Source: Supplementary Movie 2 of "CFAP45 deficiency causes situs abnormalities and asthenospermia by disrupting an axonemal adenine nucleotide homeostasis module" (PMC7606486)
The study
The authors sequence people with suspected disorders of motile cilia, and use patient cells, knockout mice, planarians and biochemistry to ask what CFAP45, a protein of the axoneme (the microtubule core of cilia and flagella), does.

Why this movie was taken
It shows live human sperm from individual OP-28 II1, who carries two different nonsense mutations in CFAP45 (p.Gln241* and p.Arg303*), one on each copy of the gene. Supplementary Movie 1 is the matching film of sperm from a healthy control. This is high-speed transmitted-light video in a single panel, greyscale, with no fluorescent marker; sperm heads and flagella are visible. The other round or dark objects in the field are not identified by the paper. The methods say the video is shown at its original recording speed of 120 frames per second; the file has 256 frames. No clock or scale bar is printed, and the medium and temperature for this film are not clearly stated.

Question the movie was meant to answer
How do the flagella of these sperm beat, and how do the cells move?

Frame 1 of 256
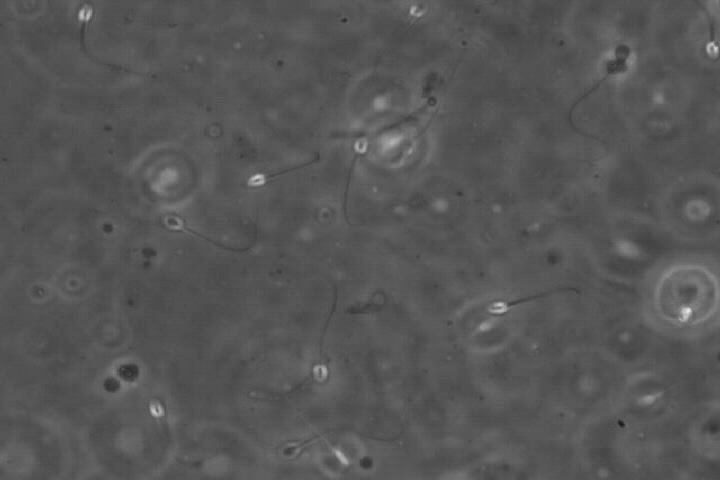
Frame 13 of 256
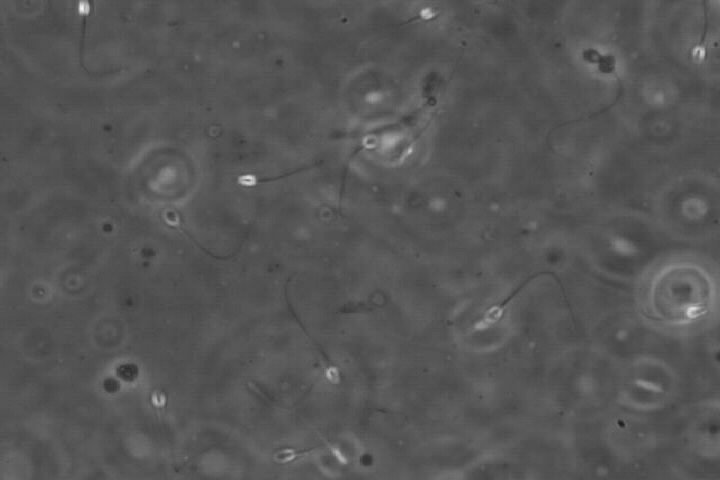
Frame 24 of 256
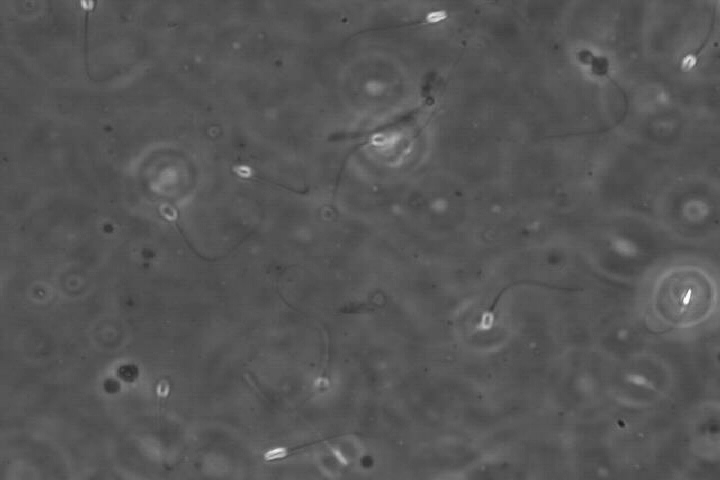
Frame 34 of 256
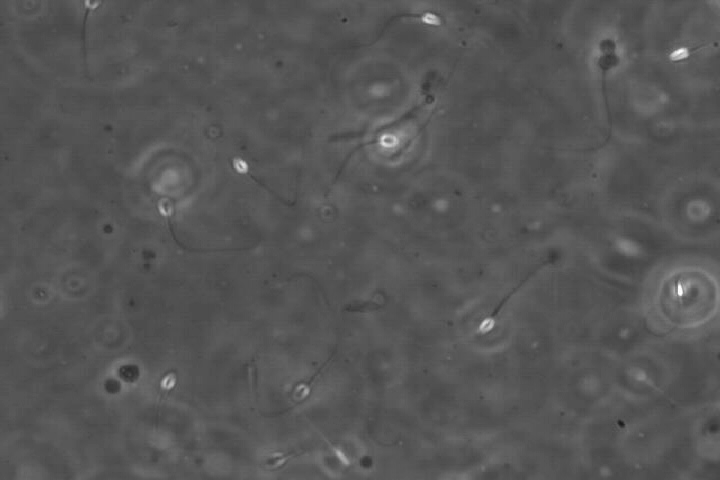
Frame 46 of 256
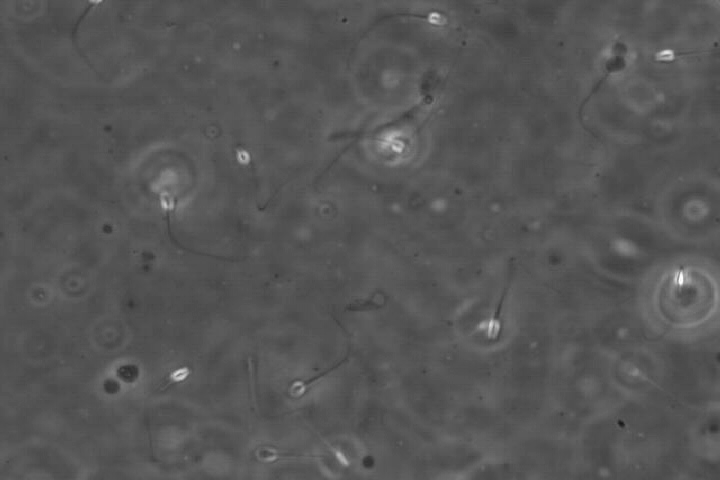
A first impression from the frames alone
The faint 'debris' rod itself travels round a loop: probably an extra circling sperm at another depth. Seen: the rod is not static. It starts beside the lower-central head, moves toward the lower-left cell (about frames 15-46), crosses above (66-95), passes to the far side near the lower-central tail (103-132), and is back near its starting place around frames 168-179. It then begins the same route again (190-256). Its long axis also changes direction. The loop is roughly 3-4 head lengths wide, takes about 1.5 s, and has the same sense (clockwise as displayed) as most circling sperm. Small particles elsewhere stay within a small fraction of this distance, so bulk flow does not explain it. Inference: an out-of-focus sperm or motile tail fragment with the same biased beat. Being out of focus, it could test whether circling depends on depth. Alternative: debris carried round by the neighbouring flagella. The rod is faint, so this needs tracking.

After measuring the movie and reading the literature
One apparently headless sperm tail swims in circles
In a film of sperm from a man lacking the protein CFAP45, a faint moving rod is the front of one beating sperm tail with no visible head, and this single tail swims round a circle much as four of the seven complete sperm tracked beside it do.

Two limits come first. This is one object in one film, and the tests that would settle whether it has a head, refocusing and a DNA stain, cannot be run on it. A substitute test on tail contrast came out partly against my reading.

The faint rod that looked like debris is alive. After background subtraction it is a blunt rod leading a long, thin, bending tail. Its tip runs clockwise round a circle of radius 26 px at 103 px/s, first closing the turn at frame 190, about 1.6 s. Tracking without hand-set waypoints agrees within 3 px over most of the film; it fails near frames 44 and 151, where identity rests on the eye.

The rod drives itself. Its tip swings at 11.3-11.8 Hz. Coherence with each of seven headed neighbours is at most 0.09, where chance reaches 0.37 and a known match scores 0.90. One other measure, the rod's long-axis angle, gave a weak 6.6 Hz peak that I attribute to crossing tails.

It shows no head. Its tip reaches about 11 grey levels, against 62-105 in seven of seven headed sperm, and four differently focused objects also stay brighter at the median. But its tail has only half the contrast of neighbouring tails and is broader in two of five stretches, so it lies somewhat off the focal plane. I put a headless tail at about 80%, a whole defocused sperm at 13% and a minute head at 6%.

Four of the seven headed sperm circle, with radii of 23-34 px and beats of 8-12 Hz; three turn clockwise and one anticlockwise, and three cells do not circle. The rod falls in those ranges. Its segment speeds of 94-125 px/s sit inside the headed circlers' 70-138 in the same frames. If it is headless, a head is not required for circling in this cell. That the bias arises in the beat is an inference; it fits the one-sided waveform in Fig. 1f but was not tested. No headless tail from a control was available, and the paper has a quarter of control paths circular.

The paper reports circling, not a headless swimmer, in the text and figures I examined. Headless tails average 2.7% in fertile men, and motile ones are known. The nearest paper, on CFAP52, reports 34% decapitated sperm in one man. What is left is one filmed example, and a reason to count heads in CFAP45-deficient semen.

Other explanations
1. Whole sperm at another depth, about 13%. For: bright core with dark flanks; half the tail contrast of neighbours; 2 of 5 stretches wider. Against: 3 of 5 stretches are as narrow as neighbours' or nearly so (2.75-3.0 px); four differently focused objects keep median peaks of 24-71 where the rod has 10. Those four are not matched to the rod for depth.
2. Sperm with a minute or pin head, about 6%. For: a bright spot about 5 px wide at the tip. Against: no pixels at head level. Cannot be separated from a neck droplet here.
3. Debris carried by neighbouring tails, under 1%. Against: own bending tail and own frequency; coherence at or below 0.09 with a chance level of 0.37. Dark dots tried moved at most 30 px, by a jumpy tracker.
4. Several unrelated segments or shadows, under 1%. Against: continuous in the frames apart from crossings.
5. Splice or compression artefact, under 1%. Against: no repeated frames; registration shifts no more than 2.4 px.

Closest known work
Nearest: PMC10735225 (opened). Loss of CFAP52, CFAP45's partner, gave 34% decapitated sperm in one man and about 40% in knockout mice, with less CFAP45. Differs: it concerns CFAP52, says Cfap45-knockout sperm have normal flagellar length, and the passages read do not describe headless tails circling.
- PMC7606486 (source, opened): circling of CFAP45-deficient sperm; no headless swimmer.
- PMC7035536 (opened): one acephalic subtype keeps progressive motility, so headless motile tails are known.
- PMC9413908 (opened): headless sperm 2.7 +/- 3.1% in fertile and 9.0 +/- 8.8% in infertile men; so-called minute heads were droplets.
- PMC10319328 (opened): Cfap52 knockout mice; no match for headless or head-tail.
- PMC7927044, PMC8377740 (opened): acephalic cohorts; no swimming paths in the passages read.
- PMC5680276 (opened): no match for headless. PMC8249298, PMC4354980 (abstracts only): asymmetric beats give circular paths in headed sperm.
Left as new: one apparently headless tail filmed circling in a CFAP45-deficient sample.

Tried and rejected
- Debris, bulk flow and multiple shadows rejected.
- Whole defocused sperm disfavoured but not excluded.
- My earlier statement that the distal tail is as sharp as its neighbours' is withdrawn: width is similar in 3 of 5 stretches, contrast is half.
- Long-axis spectrum gave 6.6 Hz; set aside for crossing tails.
- Dark-ridge comparison in a check mixes crossing tails; replaced by a check.
- Passive-particle tracks were jumpy, so only an upper bound.
- Tail trace at frame 34 runs onto a neighbour.
- Head detachment as a CFAP45 phenotype considered and not claimed.

